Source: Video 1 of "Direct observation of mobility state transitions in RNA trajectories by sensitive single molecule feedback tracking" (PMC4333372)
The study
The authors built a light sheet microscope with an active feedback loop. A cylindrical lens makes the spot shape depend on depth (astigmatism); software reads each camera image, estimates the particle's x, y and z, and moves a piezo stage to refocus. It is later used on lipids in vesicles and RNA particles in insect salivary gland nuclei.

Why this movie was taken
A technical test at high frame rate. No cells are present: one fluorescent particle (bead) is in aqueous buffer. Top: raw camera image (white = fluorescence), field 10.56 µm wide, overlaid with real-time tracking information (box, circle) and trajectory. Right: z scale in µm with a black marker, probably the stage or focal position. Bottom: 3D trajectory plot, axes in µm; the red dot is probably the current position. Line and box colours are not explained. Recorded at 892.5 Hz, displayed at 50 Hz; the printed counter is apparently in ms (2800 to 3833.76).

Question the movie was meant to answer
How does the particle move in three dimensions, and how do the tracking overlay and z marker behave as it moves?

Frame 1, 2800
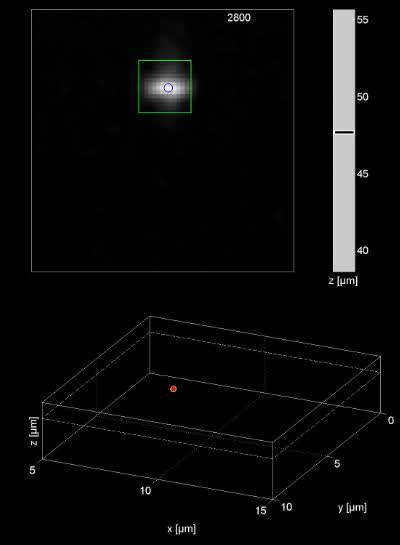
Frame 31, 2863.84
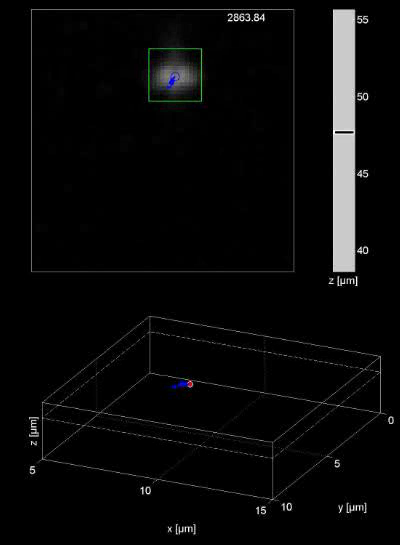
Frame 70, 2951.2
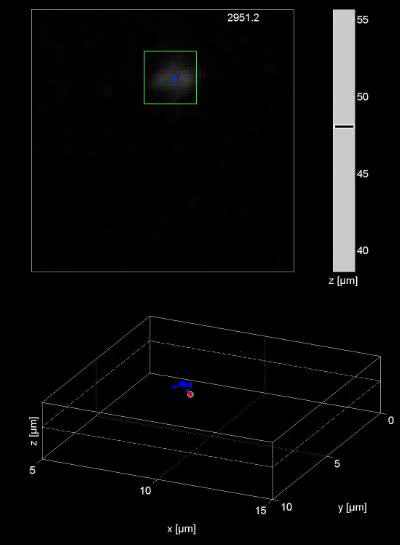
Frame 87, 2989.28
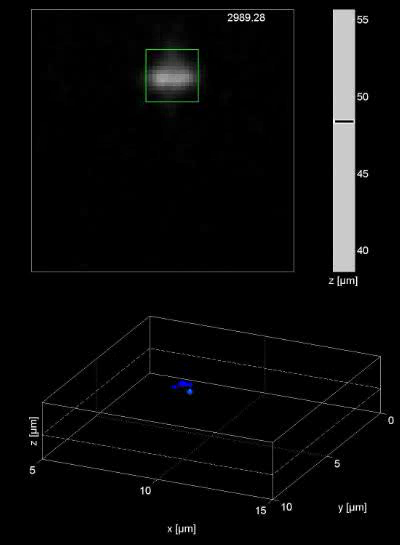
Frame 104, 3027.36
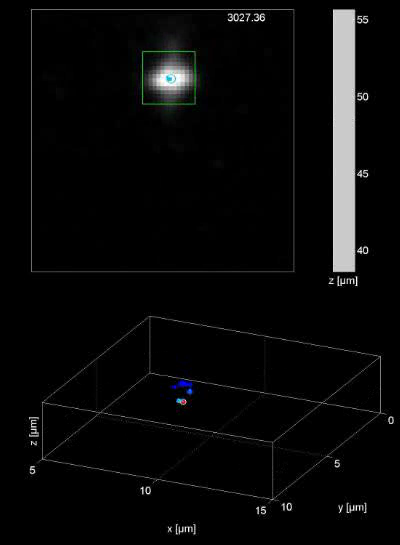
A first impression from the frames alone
Plot and image disagree on lateral scale by about 1.5x in absolute position, which decides whether diffusion looks isotropic. Seen (rough reading from the sheets): at the stated 10.56 µm field width, the bead lies about 5.5 and 3.1 µm from the image corner in frame 1 and about 7.0 and 3.0 µm in frame 464. Reading the 3D axes at the marker's depth gives about (8.3, 5.0) and (10.4, 4.7) µm. All four ratios are about 1.5, with the origin at the image corner, so the plot behaves as if the field were near 16 µm wide. The depth axis has about the same pixels per µm as the lateral axes and follows the z marker. Consequence: at the image scale, lateral (about 0.5 µm²/s) and axial (0.3-0.4 µm²/s) mobility nearly agree, as free diffusion should. At the plot scale the lateral value becomes about 1.1 µm²/s, roughly threefold above axial. That would need a nearby wall, damped or mis-scaled depth estimates, or a wrong pixel size. Inference: isotropy favours the image scale, so the plot may use a wrong pixel size. The same software used on RNA would then misstate diffusion coefficients about twofold.

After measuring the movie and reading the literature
Demo movie's 3D plot stretches sideways distances 1.5-fold
In the one test movie of a drifting bead, the axes of the 3D plot make sideways distances about 1.5 times too long compared with the stated camera field and roughly with the paper's own graph of the same track, while the one RNA movie that could be checked shows no such mismatch.

What could not be tested comes first. No raw metadata, exported coordinates or stage micrometer image was available, so no panel can be checked against true distance. There is one bead, in one movie.

The movie shows the bead as a camera image and as a point in a 3D plot. The first reader thought the panels disagree by 1.5x in lateral distance. They do. I tracked the bead and the plot's red marker. Depth is vertical on screen, so the marker's horizontal position depends only on x and y. With axes refitted from all eight box edges, the plot implies a field of 15.6 um (x 15.5-15.6, y 16.0-16.3; 283 of 294 usable frames), against the stated 10.56 um: a ratio of 1.48. Absolute positions agree: the stated field misses the marker by 54 pixels.

Which is wrong? Supplementary Figure 7 graphs the same track in nanometres. Eight by-eye turning points per axis match the bead and give about 10.8 um in x and 11.4 um in y. Both are far nearer the image than the plot, though y is 8% above the stated field and the choice of time offset moves it upward. The graph and the stated field may share one pixel-size entry, so they are not independent proof.

A simple cause fits, as inference. If the search box is 13 camera pixels, the image is 65 wide. Then 0.24 um per pixel gives 15.60 um, the plot, and 0.1625 um gives 10.56 um, the legend. The mRNA Video 4 has 128 pixels over 30.72 um, which is 0.24 um. The plot probably kept that value. Direct attempts to count Video 1's pixels were inconclusive. Against this, the described 2.5x lens would not give 0.1625 um with a 6.5 um pixel, and the spot is wider than the paper's calibration spot.

The mobility argument is weak. The lateral-to-axial ratio is 1.35 at image scale (p=0.60) and 3.0 at plot scale (p=0.053); a field of 8.58 um would also pass. Depth is stage position, and the authors say the stage lags.

The proposed twofold error in RNA diffusion is not supported. In Video 4, the one other movie testable of five opened, five hand-read frames imply 31.7 um (30.5 with free offset) against 30.72. Automatic fits failed there and in Video 7. Self-consistency is not an absolute calibration.

Conclusion: a real but ordinary axis-scaling fault in one demonstration plot. Nothing biological follows. Take lateral distances from Supplementary Figure 7, not from Video 1's 3D axes.

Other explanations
1) Plot right; stated field and Fig S7 wrong. For: Methods and Fig 1 show a 2.5x lens, which with 6.5 um pixels would not give 0.16 um; Fig S7 and the field may share one pixel-size entry, so they are not independent; p=0.053 does not exclude it. Against: 24 um pixels are not the pco.edge named for this movie, and the lateral/axial ratio would be 3. About 6%. 2) Both scales wrong. For: 8.58 um also passes isotropy, p=0.74; the spot is broad, median sigma 13.1 x 9.9 px, about 0.53 x 0.40 um at image scale, wider than the roughly 0.18-0.38 um of Supplementary Fig 1, though bead size, width definition and display contrast are unknown. Against: 4.29 um fails, p=0.003. About 6%. 3) Real anisotropy or lagging stage as cause of the mismatch: cannot alter plot-to-image ratio; under 1%. Some lag is expected and stated and lowers Dz at short lags. 4) Perspective or misread axes: refitted opposite box edges agree within about 1%; under 1%.

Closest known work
Nearest opened: PMC4333372 (source), Fig S7: same track, near image scale; the mismatch with Video 1's plot is not noted. PMC2909143 (opened, passages): 24 um EMCCD pixels with a magnifier giving 150 nm per pixel; same kind of scale setting, no plotting error described. PMC5707392 (opened, passages): pixel-locking errors; a different error. Left as new: only the note that this plot's axes are over-scaled. Other search hits were not opened.

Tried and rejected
Camera pixel grid of Video 1 by Fourier peaks: about 65 pixels in x (period 4.02) but confounded with 8x8 compression blocks, and y peaks split at 63.6 and 67.2. Box-position quantisation: no clear pixel count, and 66 weak. Automatic marker fits: Video 4 gave fields from -8.5 to 44 um and Video 7 15.3 and -47.7, residuals 15-27 px, because the detector locked onto drawn tracks or surfaces; rejected as failed tracking, not evidence. Video 4 was then read by hand, so it is less objective. Rough look at Video 7: not counted. Earlier value of exactly 1.5x with 66 pixels replaced by 1.48x with 65 after refitting.

